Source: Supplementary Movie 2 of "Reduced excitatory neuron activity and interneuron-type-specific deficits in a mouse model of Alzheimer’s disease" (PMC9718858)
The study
The authors use two-photon calcium imaging through a cranial window to compare spontaneous activity of excitatory neurons and two classes of inhibitory interneurons, somatostatin (SOM) and parvalbumin (PV), in the cortex of APP/PS1 mice (an Alzheimer's amyloid model) and non-transgenic littermates, 8-11 months old, under isoflurane.

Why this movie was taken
It is an example recording of PV interneurons in a non-transgenic PV-Cre mouse under 1% isoflurane. Cre-dependent jGCaMP7s, a calcium sensor that is brighter when calcium rises, was delivered by virus to PV cells in layer 2/3 of the somatosensory cortex. Single grey panel; no plaque channel is described. Recordings were made at 5 Hz, with fields of about 160 × 100 µm; no scale bar is visible in the two frames seen. The printed clock runs from 00:00 to 09:56, probably min:s, but the file has only about 500 distinct frames (100 s at 5 Hz), so true elapsed time is unsure.

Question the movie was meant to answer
What spontaneous calcium signals, if any, do individual PV interneurons show over time, and how do they compare between cells?

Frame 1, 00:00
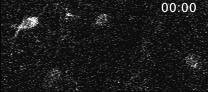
PV interneurons are the fast-spiking inhibitory cells of layer 2/3. From other work, most are basket cells that synapse on the somata and proximal dendrites of pyramidal neurons, where their GABA release limits and times excitatory firing. Spikes open voltage-gated calcium channels, and the calcium that enters binds jGCaMP7s, so a brightening soma reports recent firing. The link is loose in these cells: parvalbumin itself buffers calcium, spikes are brief, and the sensor decays slowly, so single spikes may be missed while bursts or sustained firing sum into a visible rise. Isoflurane strengthens GABA-A inhibition and dampens cortical drive, so whatever appears will be spontaneous activity in a lightly suppressed network without amyloid pathology.

Only Cre-expressing cells carry the sensor, so the many excitatory neurons between them stay dark. About four somata stand out, sparsely spaced as expected for PV cells. One is clearly brightest, with its signal continuing into a tapering process, probably a proximal dendrite; the others are dimmer and grainy, close to the noise. A small bright spot with a thin extension may be a neurite or the edge of an out-of-plane cell. The brightest cell could be active now, or simply hold more sensor or sit better in focus; only changes against its own baseline will tell.

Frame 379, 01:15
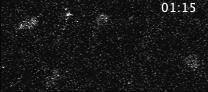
The brightest PV cell has been firing in separate bouts, and its strongest one also touches the rounder cell beyond the small bright spot. Its jGCaMP7s signal falls from the opening level to a low by 00:12, jumps at 00:19–00:20, rises again around 00:37, then climbs within about a second to its highest level and holds it from 00:48 to 00:53, before returning near baseline by 01:01. This settles the earlier doubt: its brightness at 00:00 was largely activity, not just more sensor. Lateral movement is negligible, so it does not explain the rises.

At the peak, calcium lights the soma and processes leaving both ends, probably proximal dendrites into which spikes back-propagate; in other basket cells this invasion is active but weakens with distance (PMC11872923). The sharp onset and six-second hold suggest sustained firing driven by local excitatory input. The rounder soma rises by roughly 70% over the same seconds, and the other two slightly, perhaps because they share part of that input. All four somata also start a little high and settle over the first ten seconds.

The signal between the somata swells with the 00:20 and 00:49 bouts, probably from PV neurites active together. The small bright spot stays lit throughout, so it probably belongs to another structure.

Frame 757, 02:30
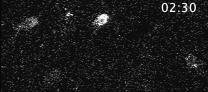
A second PV interneuron has now started to fire strongly, and the far cell begins to rise with it while the tapered cell does not. The rounder cell, beyond the small bright spot from the tapered one, stays near baseline until 02:16, makes a small brief rise at about 02:17, and then climbs continuously from 02:23 to be by far the brightest soma at 02:30. A ramp of several seconds, not a single jump, suggests that a run of spikes opened calcium channels repeatedly and that calcium summed faster than buffers and pumps could clear it. Its cytoplasm lights up around a small darker centre, probably the nucleus, from which the sensor is largely excluded.

The tapered cell makes only small, brief rises, for example near 01:38 and 02:06, neither followed by its rounder neighbour, and it is not raised at 02:30, so a shared jump in illumination is unlikely. The far cell edges above its baseline from about 02:26, with its bright lobe and the ring round its nucleus brightening together. In other work, PV cells are coupled by gap junctions (PMC7096537) and often share excitatory input, so a local group of pyramidal cells may be driving these two and not the third.

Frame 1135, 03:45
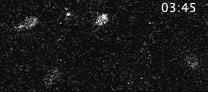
The rounder PV interneuron holds its calcium high through a long active episode, and the far PV cell is active for much of the same time. The rounder soma reaches its plateau by about 02:36 and keeps it until 03:18, so sustained or repeated firing probably kept calcium entering as fast as buffers, pumps and exchangers removed it; near-saturated signal could hide separate bursts. The far soma almost doubles its signal in three waves, around 02:31, 02:48 and 02:56, and is back near baseline by 03:06, while the tapered cell stays low. A drive shared by these two cells, or independent episodes that overlap, could explain this.

The rounder soma loses about a quarter of its signal within one second at 03:19, when its dark nuclear centre reappears. So sharp a drop is unusually fast for a soma, so a small focus change may add to it. Recovery is then interrupted: at about 03:27 the tapered cell fires a clear bout, its tapered-end process lit, and the rounder soma rebounds with it before fading on to 03:45. This joint rise hints at shared excitation.

A thin process of the rounder cell lights through the plateau, probably a proximal dendrite receiving back-propagating spikes, and dims with the soma.

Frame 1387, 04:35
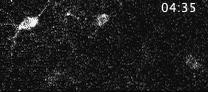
The tapered PV interneuron has become active again, in a series of bouts, and its strongest one recruits the rounder neighbour weakly. The tapered soma stays low until about 04:14, then peaks at 04:18–04:19, 04:24, 04:30 and, far brighter, at 04:35, about as strong as at 00:49. The dips between peaks suggest separate runs of spikes, the last probably longer or at a higher rate.

Its processes light up at both ends at 04:18 and 04:35, and at 04:35 a third fine one appears beside the tapered end. Calcium is therefore rising through much of the proximal arbor, probably as spikes back-propagate. The signal between the somata brightens at 04:18 and 04:35 too, strengthening the idea of active PV neurites, perhaps partly this cell's own.

The rounder cell fades to a dim level by about 03:54 but does not fully recover: it hovers roughly half above its earlier baseline, then jumps briefly at 04:35 with the tapered cell. Residual slow clearance or low-rate firing could hold it up. The bouts at 04:18–04:30 leave it unmoved, so any shared drive reaches it only when strong. The far soma is modestly raised around 04:14–04:23; the dimmest one only slightly, close to noise.

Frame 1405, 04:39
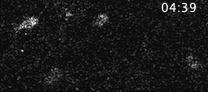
The tapered PV interneuron has come off its peak and is now clearing calcium, probably because its firing has stopped or slowed. Its soma is still near peak at 04:36, then fades to about half of its rise by 04:39, so recovery is incomplete. The processes fade first: the one at the blunt end is mostly lost by 04:37 and the third fine one by about the same time, while the one at the tapered end shortens and is almost gone at 04:39. Thin dendrites have more membrane per volume, so pumps and exchangers probably empty them faster than the soma, though their weak signal also sinks into noise sooner.

The signal between the somata drops at 04:36, before the soma has dimmed much, which fits fast-clearing neurites. The half-fall of the soma takes about four seconds.

A punctum below this cell is brightest at 04:39; it recurs at the same place in earlier images, so it is a fixed small structure, perhaps a neurite varicosity, rather than noise. The rounder cell's brief 04:35 rise fades over the same seconds, and the other two somata show no convincing rise.

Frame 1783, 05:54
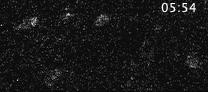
The tapered PV interneuron finishes clearing its calcium, then becomes active again, more weakly than at 04:35, and the rounder cell rises modestly with it. The tapered soma is still raised at 04:51 and near its lowest by 05:04, begins to climb after 05:22, peaks repeatedly between about 05:32 and 05:38, and is mostly down again by 05:54. Shorter or slower runs of spikes would explain this smaller, uneven rise.

The process at the tapered end is lit by about 05:30, with the first step in the soma and before the somatic maximum. Modest firing with back-propagation may already have begun, or synaptic input may be admitting calcium locally: in other work, synapses from pyramidal cells onto basket cells carry calcium-permeable AMPA receptors (PMC6194349). One image per second cannot separate these.

The rounder soma leaves its baseline at about 05:32, rises by more than half, and falls back as the tapered bout ends, so the two probably share some excitation here. The far and dimmest somata show at most a slight change. The punctum seen at 04:39 flickers in single images but persists at one place when images are averaged, which supports a real small neurite structure, though its flicker is mostly noise.

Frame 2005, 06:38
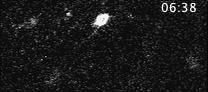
The rounder PV interneuron has launched its second large calcium event, after a brief rise it shares with the tapered cell. Its soma stays dim from 05:54, makes a small separate rise at 06:17, and rises again at 06:27 in the same second as a short bout in the tapered cell, whose tapered-end process lights up. From 06:30 it then climbs steadily to near saturation by 06:38. The ramp lasts about eight seconds, as in its first episode, so calcium probably sums over a lengthening run of spikes. The small rises may be brief bouts that did not develop further; the one at 06:27 may be the shared input that tipped this cell into sustained firing, though three seconds of lag leave that a guess.

Calcium now also fills a thin process running well away from the soma, probably a dendrite carrying back-propagating spikes, while the nuclear centre is almost masked.

The tapered cell stays slightly raised to 06:31 and is back near baseline by 06:38, and the far cell shows at most a slight rise. The strong, sustained response therefore belongs to the rounder cell alone, and the small bright spot stays lit throughout.

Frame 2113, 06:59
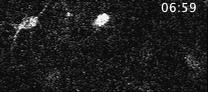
Two PV interneurons are now strongly active together, but their calcium rose at different times. The rounder cell stays near saturation from 06:38 to 06:59, so sustained or repeated firing probably keeps calcium entering. The tapered cell is dim until about 06:51, slightly raised from 06:52, then within one second much brighter at 06:59, with processes lit at both ends, probably dendrites invaded by back-propagating spikes. Its onset, well into its neighbour's plateau, cannot tell overlapping private episodes from a shared trigger, because a response in the rounder cell would be hidden near the sensor's or display's ceiling.

The rounder cell shows no sign of recovery yet: its soma is barely changed, and its dendrite flickers from second to second, sharp in one image and faint in the next, but on average stays as bright as at the start of the plateau. Such flicker in a thin, dim process is mostly noise and small focus changes. Brighter signal between the somata at 06:59 accompanies the tapered cell's firing again, supporting active neurites there. The other two somata show no convincing rise.

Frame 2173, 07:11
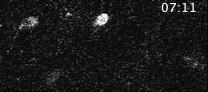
The tapered PV interneuron fires in several bouts, while its rounder neighbour holds a long plateau and only then begins to recover. The tapered soma dips at 07:01 and 07:03, is bright again at 07:05 and 07:07, then falls at 07:09 and further by 07:11. Its processes follow: mostly lost at 07:01, lit at both ends at 07:05, and nearly gone by 07:09. They refill with each bout, as expected if back-propagating spikes admit calcium that thin dendrites clear quickly. The surrounding grain rises and falls with them, again suggesting active neurites.

The rounder cell stays near saturation until 07:07; at 07:09 and 07:11 its darker nuclear centre reappears, so cytoplasmic calcium is probably starting to fall. Repeated spike runs may sustain the plateau, which could hide any response shared with the tapered cell.

The other two somata only flicker.

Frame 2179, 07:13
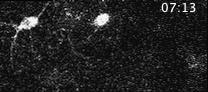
The two PV interneurons rise in the same second, another sign of a shared drive. The tapered cell is still dim at 07:12, then reaches one of its strongest signals by 07:13. The rounder cell, fading until 07:12, rebounds over the same step: its nuclear centre is masked again and its dendrite relights, so renewed firing has interrupted its recovery, as it did at 03:27. Smaller joint rises came at 00:49, 04:35, 05:34 and 06:27, so chance is a poor explanation. Common excitatory input, or gap-junction coupling as known in other cortical PV cells (PMC7096537), could explain this. The other two somata show no convincing rise, so any shared drive is local, and brighter illumination is unlikely.

Calcium fills more of the tapered cell's arbor than before: both end processes are long and sharp, with a side branch near the tapered end, probably from strong spike back-propagation. A thin curved neurite between the two cells also lights up; its parent is unclear. The raised grain around them, the strongest so far, probably includes other active neurites.

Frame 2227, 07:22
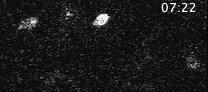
The two PV interneurons part again after their joint rise: the tapered cell clears its calcium while the rounder one stays near its ceiling. The tapered soma dims only modestly until 07:17, then drops more by 07:19 and is low and patchy at 07:22, so its firing has probably stopped or slowed. Its arbor empties first, with the side branch largely gone by 07:16, the blunt-end process lost by 07:19, and the tapered-end process shortening until it disappears at 07:22.

The rounder cell's dendrite is clear at 07:14, faint around 07:19, then sharp again at 07:21, suggesting a further run of spikes within the plateau. By 07:22 the dendrite is lost and the nuclear centre shows faintly, perhaps the start of recovery. A shared trigger at 07:13 remains possible, but each cell's own drive probably sets how long it fires.

The curved neurite is already lost at 07:14, so its parent stays unknown. The far soma rises modestly from about 07:18, by some 40%, with its ring and bright lobe both brighter. It starts after the joint rise, so it is probably a separate, weaker bout.

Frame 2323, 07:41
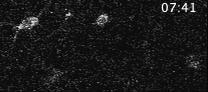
The rounder PV interneuron finally recovers from its long active episode, while the tapered one starts another bout alone. The rounder soma fades from about 07:23 without a clear rebound, faster until about 07:32 and slowly after that, and by 07:41 its dark nuclear centre is plain inside a dim cytoplasmic ring. This slowing decline suggests that the run of spikes has ended or thinned out and that pumps, exchangers and buffers now set the pace, with the sensor's slow unbinding adding to the tail. It takes about ten seconds to lose half its rise, against about four in the tapered cell, so this cell probably carries a larger calcium load, clears it more slowly, or stops firing more gradually.

The tapered soma fades to its lowest at 07:35 and is little changed at 07:38, then rises moderately by 07:41. Its tapered-end process lights up with it, and the blunt-end one faintly, so back-propagating spikes have probably returned. The rounder cell does not rebound this time, as with the tapered cell's other weak bouts near 01:38 and 02:06; whatever they share seems to reach the rounder cell mainly in stronger events. The other two somata only flicker.

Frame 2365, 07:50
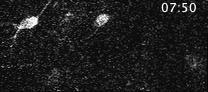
The two PV interneurons rise together again, which strengthens the case for an occasional shared drive. The tapered cell first clears its modest 07:41 bout, reaching its low at 07:44 and staying dim and patchy until 07:47. It rises at 07:48, then jumps by 07:50 to one of its strongest signals. The rounder cell stays near its recovered level through 07:48, then brightens clearly by 07:50, roughly doubling, its nuclear centre partly masked and a thin dendrite relit.

The tapered cell leads by about one second, so a common excitatory volley may have recruited it first or more strongly; weak electrical coupling is also possible. The other two somata and the small bright spot do not brighten clearly, which argues against an illumination jump. With the rounder cell out of its plateau, its response is no longer hidden, and this is its largest brief rise so far in step with its neighbour.

Both end processes of the tapered cell fill with calcium at 07:50, probably from back-propagating spikes, and the surrounding grain rises too, again fitting active neurites nearby.

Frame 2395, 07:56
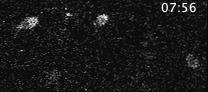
The tapered PV interneuron probably fires a second bout before clearing its calcium, and its rounder neighbour roughly follows. The tapered soma dips slightly at 07:51, regains its strength by 07:53, then fades steadily to a patchy, moderate level at 07:56. Its processes nearly vanish at 07:51, return at 07:52 with the fine third one, and are mostly lost from 07:54, the tapered-end one lingering as a faint stub.

The rounder cell stays raised to 07:54, peaking again at 07:53 with its dendrite faintly relit, and dims modestly by 07:56. Unlike its earlier plateaus, this episode is brief and ends near its neighbour's, which supports a shared drive.

One caution: the thin processes lose most of their signal within about one second, while the soma takes several. Fast clearance in small dendrites could do this, but so could noise or small focus shifts from breathing, though not the large somatic rises, which come without any sideways movement. The far soma shows a faint ring without a convincing rise.

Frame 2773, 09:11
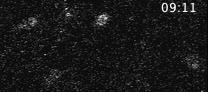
Both active PV interneurons clear their calcium and enter a quiet spell, and the rounder one then fires a moderate bout that the far cell partly joins. The tapered soma is dimmer by 08:08 and near its lowest by about 08:20, with only a small, brief rise near 08:51. The rounder soma reaches its baseline by about 08:12 and stays there to about 08:50, creeps up, rises sharply at 09:03 to more than double its baseline at 09:05, and is still raised at 09:11. That fits a short run of spikes, with calcium clearing slowly afterwards.

The far soma also brightens between about 09:04 and 09:09, by some 40%, and the tapered one only slightly around 09:04. A weak local excitatory volley may have reached all three unequally. The lull before it may reflect weak cortical drive under isoflurane.

The tapered-end stub stays faintly visible even when calcium is low, so it partly shows resting sensor in the proximal dendrite. The grain between the somata stays low through the lull, as expected if it comes largely from neurites active with the tapered cell. The dimmest soma is at most slightly raised late in the lull, close to noise.

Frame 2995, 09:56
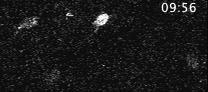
The rounder PV interneuron enters its third long active episode, which is still high when the recording ends. Its earlier bout is spent by about 09:19–09:23. Calcium then rises again at 09:24–09:26, jumps between 09:29 and 09:31 and stays high through 09:56, with a dip near 09:48–09:50. Repeated spike runs probably sustain it. Its dendrite shows faintly at 09:26 and 09:41, and its base is clear at 09:56, as expected with back-propagating spikes.

The tapered cell rises with it at 09:26, its tapered-end process lit, but is low by 09:34 and recovers only modestly by 09:56. The long episode thus starts on a joint rise, as the one near 06:30 did shortly after 06:27, so shared input may sometimes trigger sustained firing in one cell and only a brief bout in the other. The different durations again suggest that each cell's own input or excitability decides how long it fires.

The far soma stays low here, although it was active from 02:26 to 03:05 and weakly later; the dimmest soma shows only slight rises near the noise. Spontaneous PV activity here is thus uneven: brief repeated bouts in one cell, long plateaus in another, one clear episode in a third, and little or nothing detectable in the fourth.

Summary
PV interneurons are inhibitory cells that, in other work, restrain and time pyramidal firing. Their spikes admit calcium, which jGCaMP7s reports with a slow, loose link to spike number. Of four PV somata followed under isoflurane, three were clearly active. The tapered cell fired in brief, repeated bouts: at 00:00, 00:20, 00:37, 00:48–00:53, 03:27, 04:18–04:35, 05:32–05:38, 06:59–07:07, 07:13 and 07:50–07:53. The rounder cell had fewer, longer episodes: about 02:23–03:18 with a slow recovery, 06:30–07:22, and from 09:25 to the end at 09:56. The far cell had one clear episode, about 02:26–03:05, and weaker rises later. The dimmest soma barely changed. During strong events calcium also filled thin processes, probably dendrites invaded by back-propagating spikes. The two most active cells often rose together, at about 00:49, 03:27, 04:35, 05:34, 06:27, 07:13, 07:50 and 09:25, but stayed high for different lengths of time. The images sampled, about one per clock second, are all different, so the clock very probably shows true elapsed time, about ten minutes.

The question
The movie answers the question for this field. Individual PV interneurons do show spontaneous calcium rises, and these differ between cells. At its largest the signal rises about four times its baseline in the rounder cell, where the image clips, about two and a half times in the tapered cell and about once in the far cell. Half of a large rise is lost in about four seconds in the tapered cell and about ten in the rounder one. Fast fluctuations in these two cells are correlated (about 0.5, higher than in any time-shifted comparison), the rounder cell following by about a second, while their slow plateaus are not. Brightness depends on sensor level and focus, so only changes within each cell are safe to compare. One non-transgenic field cannot show how amyloid changes PV activity.

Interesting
First, one cell makes long plateaus and its neighbour short bouts. This could reflect different PV subtypes, input or calcium buffering, or saturation hiding separate bursts. I am fairly sure of the pattern, unsure of the cause. Cell-attached recording during imaging, then staining for parvalbumin and subtype markers, would test it.

Second, joint rises recur, yet last different lengths of time, and two of the three long plateaus begin on or just after one. Shared excitation could explain this, as could gap-junction coupling, which is known between cortical PV cells (PMC7096537). My confidence that the coincidence is real is moderate to high; the cause is open, since the signal between cells also swells at these moments and could leak slightly into weak rises. Imaging pyramidal cells alongside and paired recordings would help.

Third, thin processes light up with somatic events and often fade first. Dendrites may clear calcium faster, but noise and focus shifts could mimic this. I am confident they light up, less so about clearance. Fast volumetric imaging with a calcium-insensitive red label would separate calcium from movement.

